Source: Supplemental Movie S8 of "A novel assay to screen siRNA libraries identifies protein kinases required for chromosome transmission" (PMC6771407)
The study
The authors built an imaging assay based on a human artificial chromosome carrying short-lived GFP, used it to screen siRNAs against human kinases for effects on chromosome inheritance, and followed up selected genes in human HT1080 fibrosarcoma cells and nontransformed retinal pigmented epithelial (RPE) cells.

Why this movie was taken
It is one of a set of live-imaging movies, made for several kinases, to check phenotypes seen in fixed cells after siRNA knockdown. Here the target is the kinase STK38, going by the file name. One grayscale panel, 719 by 581 pixels, 265 frames. The signal appears to be a DNA or chromatin label, but the available text does not name it. The cell line is not stated for this movie; it is probably RPE, but HT1080 is possible. Frame interval, time since transfection, total duration and scale are not given, and no clock or scale bar is visible in the first and last frames.

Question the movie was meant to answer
How do nuclei and chromosomes look and behave over time, including through cell division, in cells treated with siRNA against STK38?

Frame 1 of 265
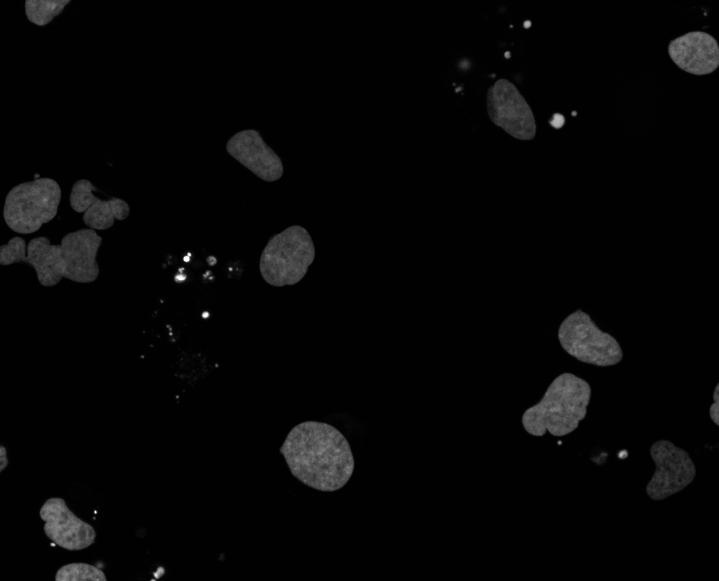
These are cultured human cells, probably RPE, seen only through what appears to be a chromatin label, so each glowing body is a nucleus and the cytoplasm and spindle go unseen. In a normal cycle the cell replicates its DNA, condenses it into chromosomes, aligns them on a spindle and separates the sisters, and each daughter then rebuilds one smooth, oval nucleus. STK38 (NDR1) is a Hippo-related kinase. Other work links it to centrosome duplication, cell-cycle progression and apoptosis (PMC7105721), and its depletion to chromosome misalignment (discussed in PMC4460818), so losing it could disturb division at several points.

At this moment every clearly visible nucleus is in interphase: chromatin is decondensed and finely textured, with no metaphase plates or separating anaphase sets. Several nuclei are ovals, but others are indented, and two neighbours are strongly lobed, their chromatin divided into connected lobes. Such shapes can form when the envelope reassembles around poorly segregated chromosomes, though mitotic slippage, failed cytokinesis or altered nuclear mechanics would also do it. One nucleus is notably large, possibly from extra DNA or simply from flatter spreading.

Compact, bright bodies cluster where no intact nucleus lies, and a larger round one sits just outside the upper-right nucleus. They are probably remnants of dead cells, although label or transfection aggregates are possible. The study's negative-control movie opens with smooth ovals only, so the lobing may be treatment-related, but one field each cannot assign it to STK38 loss.

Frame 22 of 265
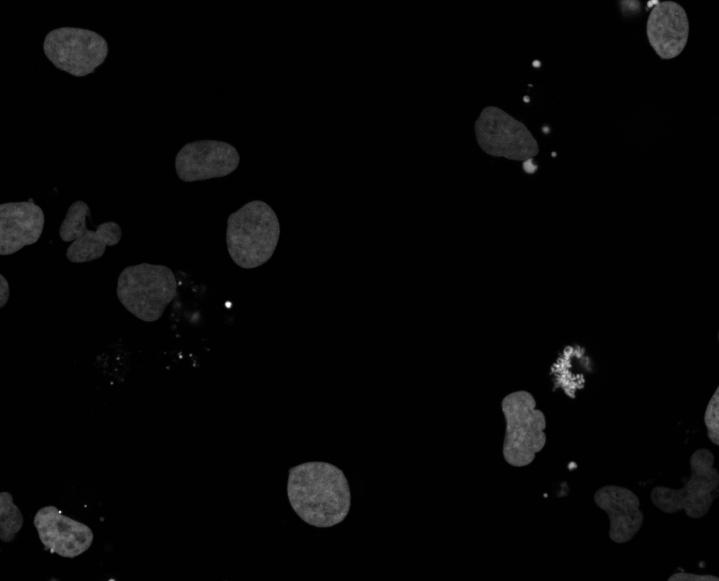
One cell has entered mitosis: the indented nucleus above the lobed one kept interphase texture through most of the interval, then its chromatin coarsened around frame 19, as in prophase. By frame 22 it is a bright, ragged, horseshoe-shaped set of condensed chromosomes around a clear centre. This resembles a prometaphase ring, in which chromosomes gather around the forming spindle after the envelope breaks down, though neither spindle nor envelope is labelled. So this cell passed G2 and condensed its DNA despite its indented nucleus; whether it can align and segregate is still open.

The large lobed body at the left in the first note was in fact two abutting nuclei: a compact one moved away by frame 8, leaving a smaller lobed one that drifted toward the field edge. The other lobed nuclei keep their lobes while bending as their cells move, and another enters at lower right, so this architecture is stable in interphase. Its origin was not recorded.

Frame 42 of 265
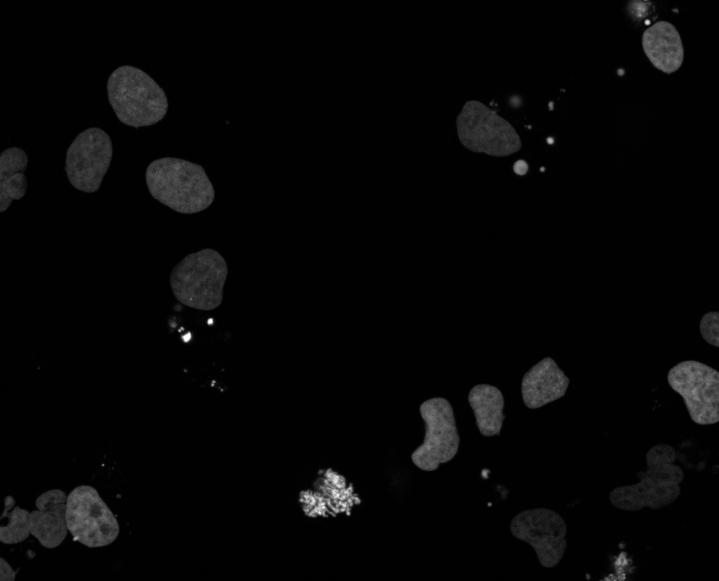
The cell in prometaphase has completed chromosome segregation, so its machinery for alignment and separation still works despite its indented starting nucleus. Its chromosomes gather into a plate by frame 25 and hold it through 28; at 29 the plate splits lengthwise into two ragged layers, and by 30 two separate sets face each other, with no obvious laggard or bridge. The plate lasts only about four frames, so the spindle checkpoint was probably satisfied quickly and cohesin cleaved at once. The sets decondense and swell into two angular but unlobed nuclei; their unequal areas may reflect tilt rather than unequal DNA. Cytokinesis is unseen.

Two more cells have begun mitosis. The large round nucleus at the bottom shrinks and coarsens by frame 39, then becomes a broad, irregular mass of condensed chromosomes, perhaps containing extra DNA. Another at the lower edge condenses similarly.

The lobed neighbour of the divided cell has smoothed most of its scallops without dividing, so I overstated the stability of these shapes: some are reversible in interphase, probably through changing envelope tension or cytoskeletal forces.

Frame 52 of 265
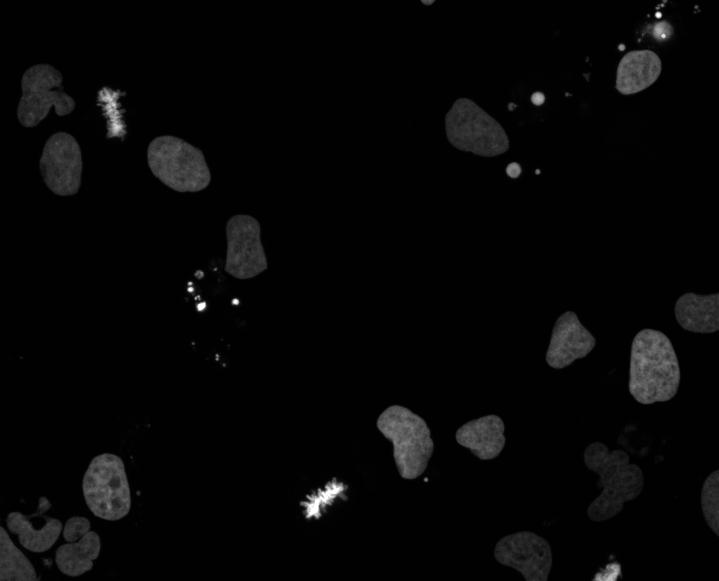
One cell has already segregated its chromosomes while two others hold metaphase-like plates, which suggests bipolar spindles form and congression works in all three. The cell at the lower edge condenses around frames 39 to 41 and gathers into a compact clump, cropped by the edge. At frame 49 this opens into threads, and at 50 a compact bar of chromosomes faces a second set just at the edge: anaphase, about ten frames after condensation. By 52 the visible set is thickening.

The bottom cell's broad chromosome mass narrows into a plate by frames 44 to 45 and stays there at frame 52, unsegregated. That wait is already about twice the first divider's, but is too short to call a checkpoint delay. Its plate is only modestly longer than the other, weakening my guess of extra DNA. The large oval nucleus at upper left moves faster: threadlike prophase chromatin at frame 47, ragged chromosome groups at 49, a plate by 51.

The first divider's daughters separate, and their areas become more alike, favouring tilt or uneven expansion over unequal DNA. One gains a shallow notch, while a large indented neighbour rounds into an oval, so interphase forces probably shape nuclei both ways. The deeply lobed nuclei, including one re-entering at the left, remain lobed and undivided.

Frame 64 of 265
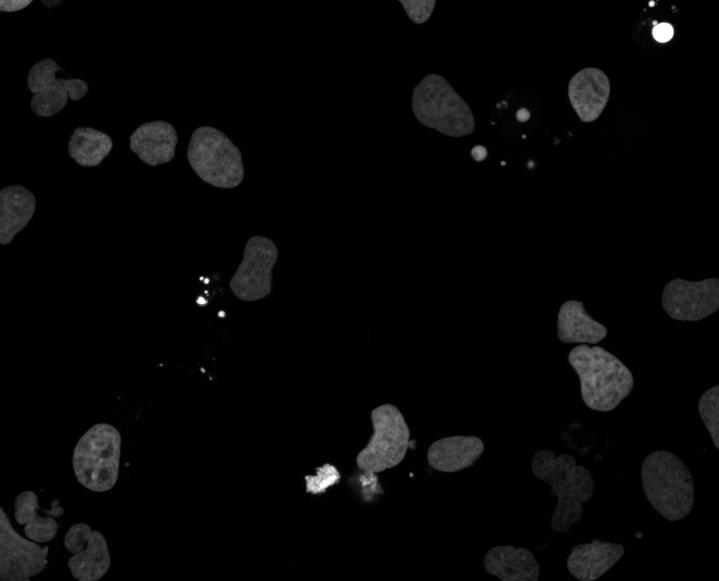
Two more cells complete chromosome segregation, but on different schedules. The upper-left cell holds its plate only about five frames: by frame 56 its sister sets face each other with arms trailing inward, by 57 they are compact, and by 64 they have decondensed into two small, similar, slightly angular nuclei, with no obvious lagging chromosome.

The bottom cell still holds a plate at frame 59, opens into a broad, threadlike mass at 60, which is early anaphase, and has two sets by 61. Its plate lasted about 15 frames, nearly four times as long as the first divider's, so a delay in satisfying the spindle checkpoint now looks plausible, though one cell could simply be normal variation. The plate turned before the sets parted, probably as the spindle rotated. From 62 to 64 one set is much dimmer and blurred, so it probably lies at a different height; focus prevents a comparison of their DNA.

At the lower edge, the set that separated at frames 49 to 50 smooths into a single angular nucleus, the one visible daughter of that cell. The strongly lobed nuclei stay in interphase.

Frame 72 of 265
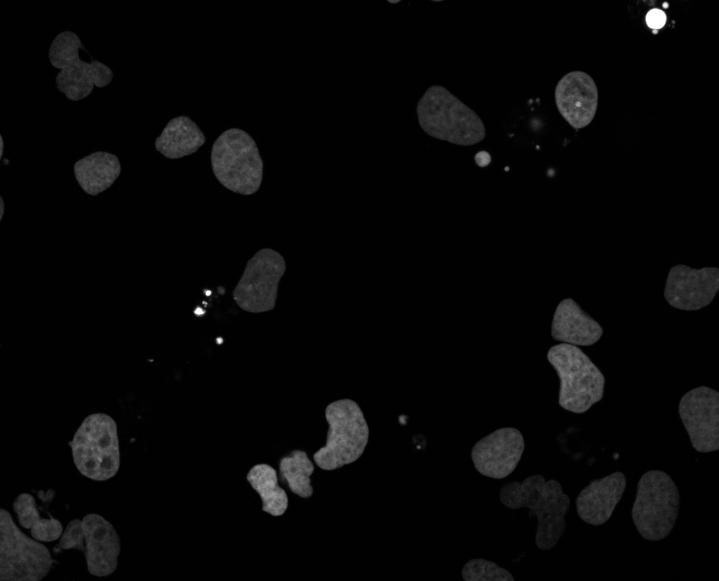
The bottom cell is leaving mitosis: both chromosome sets decondense and rebuild interphase-like nuclei. The better-focused set loses its ragged, bright chromosome texture from frame 67 and becomes a smoother, waisted nucleus by 72. Its sister comes into focus at 65, lies against the crescent-shaped neighbour through 68, then separates and swells into a notched body. Reassembling envelopes probably follow the irregular outline of the chromosome mass, and crowding may add to the sister's notches. This shows how an indented nucleus can arise at mitotic exit, though these shapes may still smooth out.

No chromatin bridge or clear micronucleus appears between the daughters, so the long plate stage did not end in an obvious segregation failure. The notched daughter remains dimmer and somewhat smaller even with better focus, so unequal DNA is possible, but residual tilt could also explain it.

The upper-left daughters become smoother and move apart, consistent with early-G1 spreading. No other cell visibly enters mitosis, and the deeply lobed nuclei persist.

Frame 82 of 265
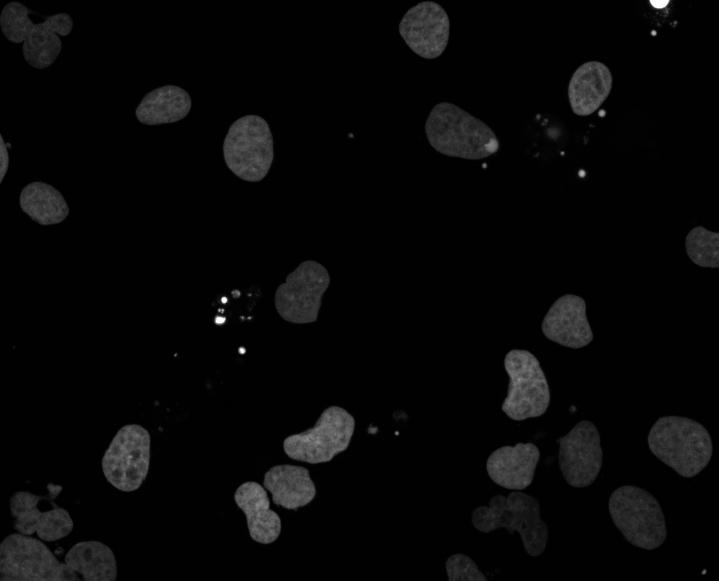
The two newest daughter pairs are settling into early G1, and no clearly visible cell enters mitosis. The bottom cell's notched daughter swells into a smoother, polygonal nucleus, filling its notches mostly by frame 77, probably as chromatin decondenses and the envelope expands. Its area now approaches its sister's, so the earlier size gap probably reflected slower expansion or tilt, weakening my suggestion of unequal DNA. The sister keeps its waist, so some irregularity from mitotic exit outlasts the first swelling. The upper-left daughters are now smooth ovals, still moving apart.

Shape also changes without division: an oval nucleus above the dim lobed one at lower right gains a notch by frame 80, and the central nucleus becomes indented. Cytoskeletal forces or crowding could do this. The upper-left lobed nucleus splays its lobes but stays connected.

A small bright body now overlaps the tip of the large upper-right nucleus. It lay outside beforehand, and the nucleus did not divide, so it is probably debris under, over or taken up by that cell, rather than a new micronucleus.

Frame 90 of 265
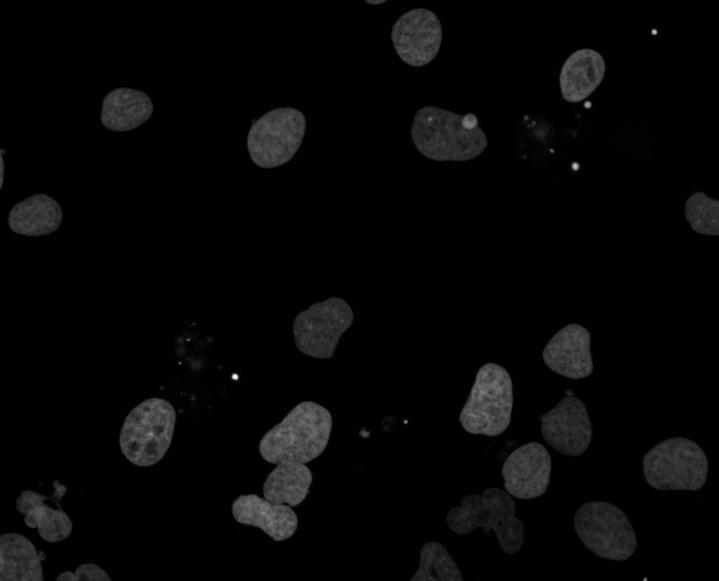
The cells remain in interphase, with no clearly visible nucleus condensing its chromatin, and several nuclei are relaxing back toward smoother shapes. The nucleus above the dim lobed one loses its recent notch by about frame 86. Its bean-shaped neighbour straightens its concave side between frames 85 and 89, and the long-lived crescent swells into a broad oval. Shifting cytoskeletal load as the cells migrate probably drives this, so single-frame indentations are weak evidence of abnormal division. The deeply lobed nuclei keep their lobes, and the bottom pair's waisted daughter keeps its waist while turning, which suggests a more fixed architecture.

The upper-left daughters separate rapidly, as expected of motile sister cells.

In the upper-right cell, the bright body moves from the nuclear tip to its upper edge, while a smaller speck that lay below the nucleus apparently crosses it in a similar direction. Such movement favours cargo or debris passing over or under the nucleus, supporting my reading that this is not a micronucleus.

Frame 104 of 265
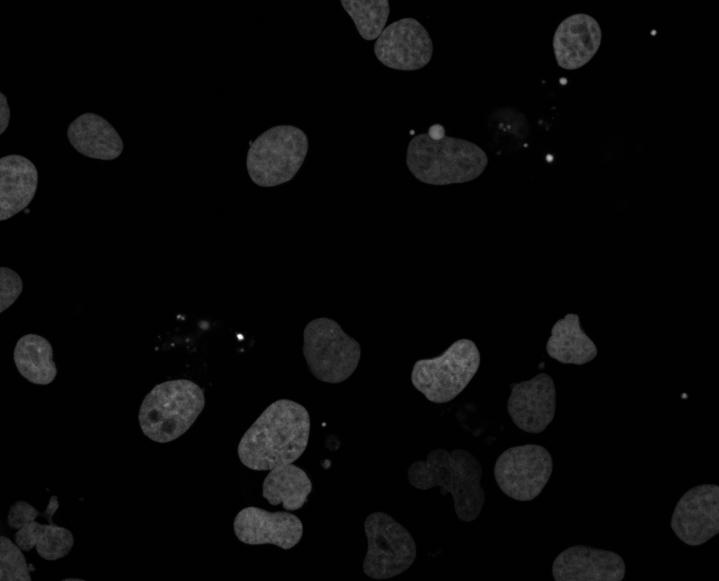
The cells stay in interphase, with no clearly visible nucleus condensing its chromatin, while migration keeps reshaping the nuclei. The central nucleus fills its indentation by about frame 97. Its bean-shaped neighbour does the reverse, bending again from about frame 92 and becoming strongly concave by 104 as the cell moves and its nucleus turns. Opposite changes in nearby cells fit local cytoskeletal load better than a shared cell-cycle step.

The bottom pair separates slightly. The waisted daughter keeps its waist, whereas its sister, which had smoothed, develops a notch on the side facing it from about frame 95. Early-G1 smoothing was therefore not final; that notch could reflect crowding or a persistent envelope fold. The strongly lobed nuclei flex without coming apart.

In the upper-right cell, the bright body now sits just beyond the nuclear edge and the smaller speck has also emerged past it, further favouring cytoplasmic cargo or adhering debris over a nuclear structure. Neither movement coincides with a division.

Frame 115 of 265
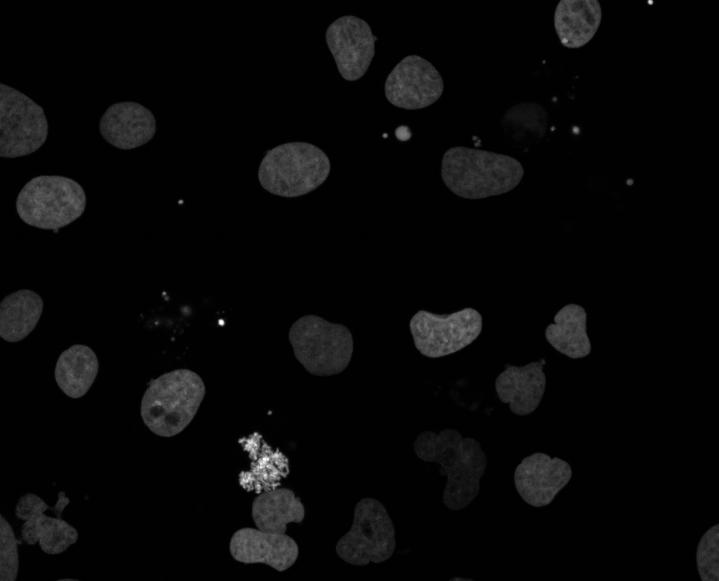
The large oval nucleus just above the bottom daughter pair, the former crescent, enters mitosis. It keeps interphase texture through frame 109, contracts and becomes indented by 111, and fills with coarse granules by 113, as in prophase. By 115 its chromatin is a bright, ragged, clumped mass of chromosomes with a deep bay on one side, suggesting prometaphase after envelope breakdown. This switch takes only a few frames, as expected when CDK1 activation drives condensation. The bay may mark where the unseen spindle is forming or carry over the nuclear indentation; alignment remains untested. I attributed this nucleus's earlier swelling to cytoskeletal load, but G2 growth may also have contributed.

The other clearly visible cells remain in interphase. The round nucleus beside the dim lobed one develops a notch by 115, while the strongly lobed nuclei persist. The bottom daughters come back into contact without losing their separate outlines.

The upper-right nucleus leaves the bright body well behind, further supporting debris over a micronucleus.

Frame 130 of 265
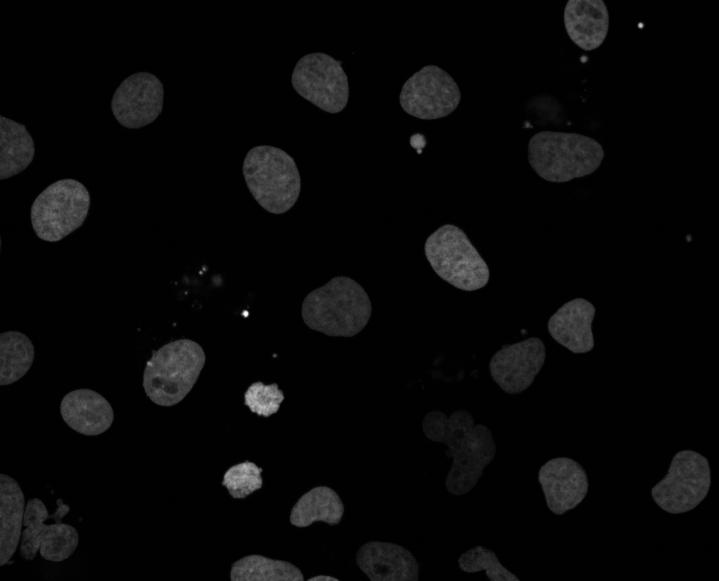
The mitotic cell aligns its chromosomes, separates them and begins rebuilding two nuclei, all within this interval. Its clumped chromosomes are still converging at frame 117, form a plate by 119, begin to split at 123 and lie in two sets by 124. A single thin strand then spans most of the gap between the sets, and at 125 a short arm still points from the lower set toward its sister. A long chromosome arm trailing behind its centromere would look like this; a brief chromatin bridge is also possible. It is gone by 126 to 127, and no chromosome is left behind. The sets are compact at 127, then swell into similar, dimmer, ragged bodies by 130 as chromatin decondenses. The plate lasted only about four frames, so the bottom cell's long wait looks more like cell-to-cell variation than a uniform checkpoint delay.

The earlier bottom daughters part, and the notched one keeps a deep bay. Meanwhile the bean-shaped nucleus becomes oval and the notched nucleus below it smooths, again without dividing. The dim lobed nucleus persists, and another irregular one enters at the lower edge.

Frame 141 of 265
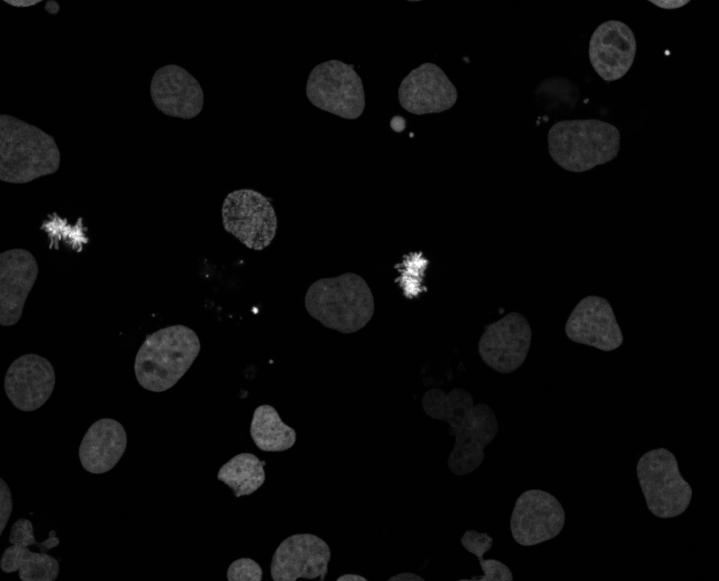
Three cells enter mitosis, two of them almost together. The bright oval at the left turns granular by frame 134, shrinks and indents at 135, and becomes a ragged crescent of separate chromosomes by 137. The cell beyond the central nucleus becomes concave and brighter, then resolves into condensed threads by 137. Both sets gather toward plates by 139 to 141, probably as the envelopes break down and spindle microtubules capture kinetochores. Chromosome arms still project from both, and neither has segregated. A third cell, above the central nucleus, coarsens to a prophase-like texture by 141, so G2 exit and congression still work here, although the extent of STK38 depletion is unknown.

The newest daughters decondense and swell but stay irregular: one becomes notched, the other angular, again linking mitotic exit to nuclear shape. The brief strand at their anaphase is the only segregation irregularity seen, and it need not be the cause. At the lower edge, the irregular nucleus draws into two lobes joined by a thin chromatin neck; its origin was not recorded, so a bridge or simple constriction are both possible.

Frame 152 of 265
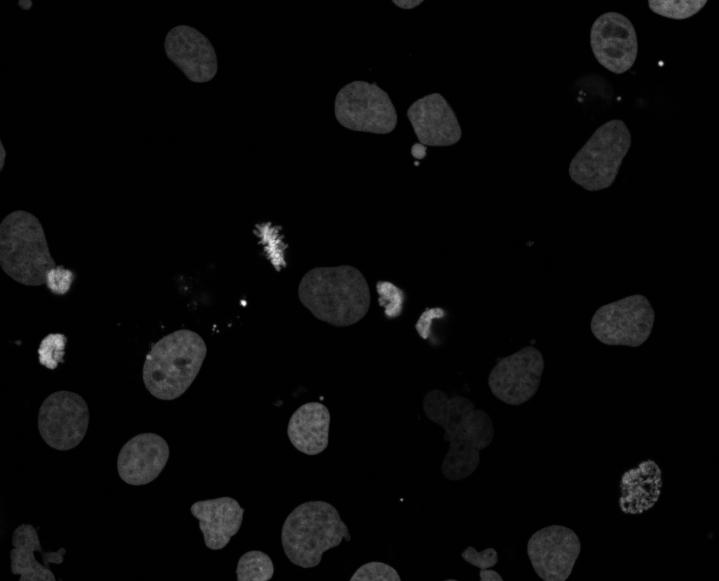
The two cells that entered mitosis together enter anaphase within a frame of each other. The one beyond the central nucleus tightens its plate by frame 145, shows parting threadlike sets at 146 and two sets by 147. The left cell keeps its plate through 146; at 147 the plate broadens into a fan of chromosome threads, the start of anaphase seen obliquely, and by 148 one set is a sharp rosette while its sister is a faint blur at another height, refocusing at 150 to 151. In the other cell, too, one sister blurs at 148. Both spindles were therefore probably tilted to the dish. By 152 all four sets are smoothing, as expected when mitotic kinase activity falls and chromatin decondenses. No obvious bridge or laggard appears in focus. The plates lasted about five and seven frames, so the bottom cell's 15-frame wait still looks like the exception.

The third cell resolves its prophase chromatin into chromosomes by 144 to 145 and forms a plate by 147 to 148, still unsegregated. A notched nucleus at lower right turns coarsely granular between 150 and 152, entering mitosis.

One daughter from the preceding division fills its notch while its sister stays angular, so shape at mitotic exit is again only partly lasting.

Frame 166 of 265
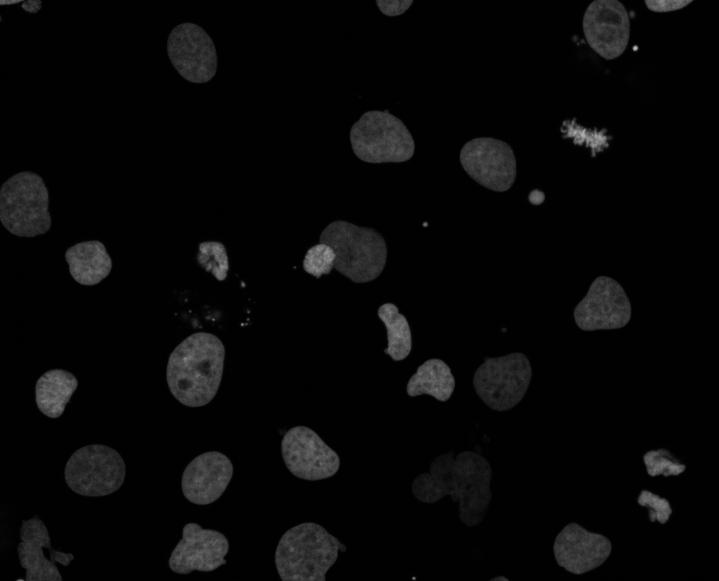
Two more cells complete chromosome segregation and a third reaches metaphase. The cell beside the central nucleus holds its plate until frame 158, resolves into parting chromosome sets with threadlike arms by 159, and has two sets by 160, without a lasting bridge. Its plate lasted about 12 frames, close to the bottom cell's 15, so calling that wait an exception was too strong. The lower-right cell is faster: a plate at 155 to 160, anaphase at 161 and two sets by 162, when one chromosome arm trails from the upper set into the gap before being drawn in by 163. The elongated upper-right nucleus turns granular by 160 to 161 and carries a plate by 165 to 166, its arms still projecting.

The four earlier daughters expand, but three are notched or curved, and one of the pair beyond the central nucleus bears a tiny stalked bleb from about 156, again linking irregular shape to mitotic exit. The bilobed lower-edge nucleus leaves view, its neck unexplained.

The round body beside one upper nucleus is the same bright body that lay outside the upper-right nucleus from the first frame, left behind and then met by this cell. It predates every division seen here and has changed neighbours, so it is probably extranuclear debris rather than a new micronucleus.

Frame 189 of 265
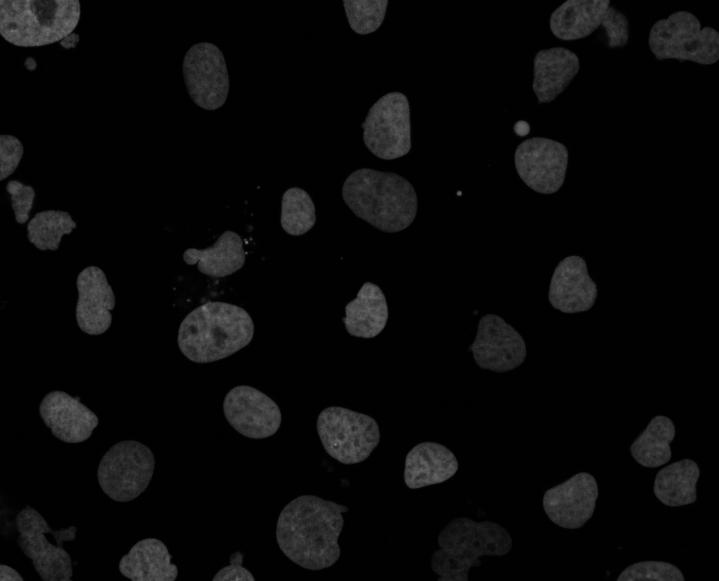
Two cells complete chromosome segregation, one from interphase to separated sets within about 12 frames. The large nucleus at the left edge still has interphase texture at frame 170. By 174 its chromosomes are scattered in a prometaphase-like cloud, by 177 they form a plate, at 181 sister sets part with threads between them, and by 182 they are compact. The upper-right cell holds its plate to 173 and enters anaphase at 174. At 175 its two sets are joined by one thin, straight chromatin strand, either a bridge or a long trailing arm. Both sets then leave focus at 177, so whether it broke or was drawn in is unseen; the daughters refocus from 178 to 180 as crescents. A condensed chromosome set also enters at the upper left edge at 173 to 175 and decondenses, a daughter of a division outside the field.

The sister nuclei beside and beyond the debris diverge: one smooths into an oval, while the other carries a bud on a narrow neck from 174 onward. The bud could hold a mispositioned chromosome or be an envelope bleb; no laggard was evident at its division. The new left daughters are also notched and lobed.

The round body blurs from 168, then refocuses beside the same nucleus, so it probably shifted in height.

